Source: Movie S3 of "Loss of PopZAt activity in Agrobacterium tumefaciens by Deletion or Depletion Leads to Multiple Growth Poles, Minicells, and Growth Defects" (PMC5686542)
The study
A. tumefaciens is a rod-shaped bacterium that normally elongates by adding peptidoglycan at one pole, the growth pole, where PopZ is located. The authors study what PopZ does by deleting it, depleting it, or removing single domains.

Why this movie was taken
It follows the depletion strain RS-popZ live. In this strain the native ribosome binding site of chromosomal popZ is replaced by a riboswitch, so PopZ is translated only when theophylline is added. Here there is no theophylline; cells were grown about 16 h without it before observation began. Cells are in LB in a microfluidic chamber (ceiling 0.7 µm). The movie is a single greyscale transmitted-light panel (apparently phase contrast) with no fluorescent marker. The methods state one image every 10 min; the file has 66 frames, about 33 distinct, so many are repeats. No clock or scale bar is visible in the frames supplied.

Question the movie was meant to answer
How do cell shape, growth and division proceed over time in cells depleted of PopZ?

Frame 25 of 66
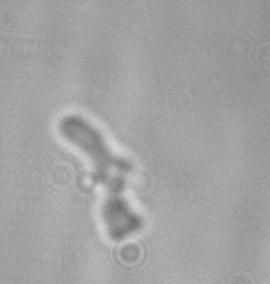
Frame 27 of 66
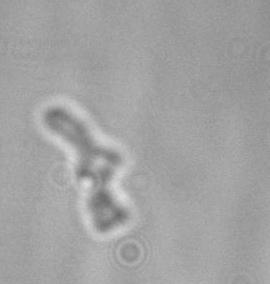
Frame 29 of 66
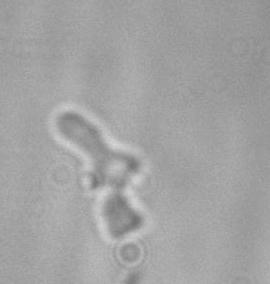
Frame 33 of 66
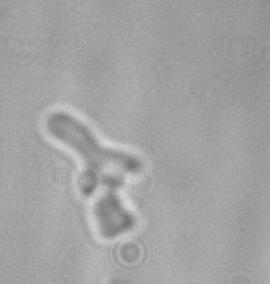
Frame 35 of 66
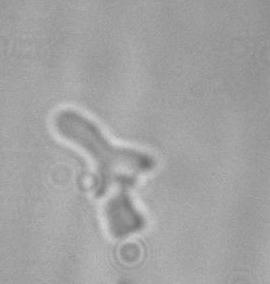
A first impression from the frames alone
Poles that stay pressed against a sister fork, while the one that slides free grows as a single tip. The rod's new pole forks while facing the sister (frames 21-33), and the branched cell's pole flares and splits beneath the smooth cell (49-65). The sister's bud, facing the rod, takes a crossbar shape and may also split. The smooth cell's new pole slips past its neighbour at frames 46-49, grows into open space and stays single for about 90-100 min, although it comes from the same lineage and should have no more PopZ. This suggests that contact or an adhering sister helps decide whether a weakly focused growth zone splits. Low PopZ would permit splitting and local obstruction would trigger or orient it. Only four poles are available, and the smooth cell's free end becomes angular at frames 63-65, which weakens a strict rule.

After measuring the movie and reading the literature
Freed poles fork too, only later
In four growing tips followed in open fluid in bacteria lacking or depleted of the pole protein PopZ, all four split in two, so a tip need not be touching a sister cell when it splits, although sister-facing tips split first in three pairs.

Agrobacterium normally elongates from one pole, and PopZ keeps that growth zone single. The first reader saw that, in a PopZ-depleted lineage, poles facing a sister forked while one that slid into open medium did not, and proposed that contact helps decide.

What cannot be tested comes first. No movie carries a marker for the growth zone, none separates sisters experimentally, and every cell lies under a 0.7 um ceiling. Cause is therefore inferred.

The pictures are partly as described. S3 holds 33 distinct images. The rod's pole has two tips by frames 23-25 facing its sister, and the branched cell's pole flares under the smooth cell at 49-53. The smooth cell's pole slides free at 46-49 and looks single until about 59. Then it forks as well: two corners lie about 26, 32 and 38 px apart at 61, 63 and 65. The contrast is a 40-60 min delay, cut short by the end of the film.

Across the three movies, 4 of 4 tips ending in open medium forked. The cleanest is the isolated cell that opens S1, whose corner distance grows from 8 to 27 px with no cell beside it. S1's slid pole shows two foci from frame 35 and S2's left tip by 9-10. Contact at the time of forking is not required. Only one of the four was never seen beside a sister, so an effect of earlier contact remains possible. A fifth open tip in S2 stayed single for nine images and then gained a lobe on a neighbour's side, which leans the other way.

One regularity survives: in 3 of 3 pairs where a sister slid free, the facing pole forked first. But the first S3 pair shows a similar lag although both poles face each other. There the early forker is the growth-pole-side daughter: before division its side lengthened from 25 to 52 px while the other stayed at 43-47 px. The same side forks first in all three pairs where it can be assigned. Lineage is thus at least as good an explanation as contact; so is the simple fact that a widening pole cannot slide.

The source paper already reports that new poles at division sites are unstable and split by widening, and Fig 3A shows free forks. Fig 4E marks the free S3 pole as single at 200 and 240 min. The nearest independent paper, PMC5553026, also reports pole splitting. What is left as new is only an order in a few pairs. I found no paper on contact-triggered forking.

Judgement: intrinsic splitting about 75%; contact as accelerator about 10%.

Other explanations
The test that would separate these (separating sisters early, pressing free tips on walls, a growth-zone marker) cannot be run on these files.
1. Contact required while forking: against 4 of 4 tips. Under 3%.
2. Contact hastens or orients forking. For: 3 of 3 slid-free pairs (S3 49-53 vs 61; S1 two foci from about 28-29 vs 35, i.e. 30-35 min at 5 min per image; S2 by about 4-6 vs 9-10, interval unknown); S2 tall arm as above. Against: the first S3 pair has the same lag with both facing; an S1 arm facing a sister stays single from about 33 to at least 47, though it may have stopped being a growth pole. About 10%.
3. Lineage: the growth-pole-side daughter forks first. Tested in S3: before division the rod's tip-to-neck length grows 25 to 52 px (frames 1-15) while neck-to-base stays 43-47 px, so the rod is the growth-pole side, and it forks first. The branched cell (second S3 pair) and S1's upper cell are also that side. So 3 of 3 pairs where the side can be assigned, including the pair with no freed pole; S2 not assignable. Alone it explains all four pairs' order that can be scored except S2. About 40% as cause of the order.
4. Reverse cause: a widening pole cannot slide, so the still-single sister is displaced. Fits 3 of 3 slid pairs, does not explain the first S3 pair. About 30%.
5. Chance: 3 of 3 one way is 1 in 8. About 20%.
(2-5 are shares for the cause of the order.)
6. Artefact of focus, halo or repeats: under 3%; lobes persist and separate over several distinct images.

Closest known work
Nearest: PMC5686542 (opened), the source; already reports and plots splitting of free and sister-facing poles and, unremarked, the S1 order.
PMC5553026 (opened in passages): independent delta-popZ study; Y-forms arise when a growth pole splits into two (Fig 1C caption and Movie S1 text); no sister-contact claim in the passages read; figure itself not seen.
PMC3297577 (opened in passages): Streptomyces DivIVA tip-focus splitting, 42 of 52 nascent branches; shared idea of intrinsic splitting of a polar focus, different organism and subapical branches.
PMC6978421 (abstract only): mycobacterial new poles have a variable lag; lead only.
PMC4907119 (delta-podJ; not available; known only through the source's description).
PMC8092280, PMC5431147 (listings only): tip-growing fungi and plant cells at narrow gaps.
Left as new: only the untested order of sisters (facing or growth-pole-side pole first) in three or four pairs. No paper on contact-triggered forking was found.

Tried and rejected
Whole-cell threshold segmentation merges or splits neighbours and halo in S3; areas not used. Contour-corner distance: positive control is the obvious S1 fork (8 to 27 px); S3 values at 47-59 not used (partial or merged contours); the 65 value uses the mean of two adjacent corners. Bright-focus count gives an independent check in S1 and S2; its boxes also catch neighbouring bodies, so only foci checked against the picture were counted, and the S2 facing pole was partly cut by its box. Perpendicular width gave a noisy trend for the bud and failed for the forked rod. Fixed-row neck measurement in S3 has a few px scatter but the one-sided growth is clear. The rod's left arm lying single against the sister (29-57) is not counted as a contact tip that fails to fork: it is probably a non-growing old pole after about 39.

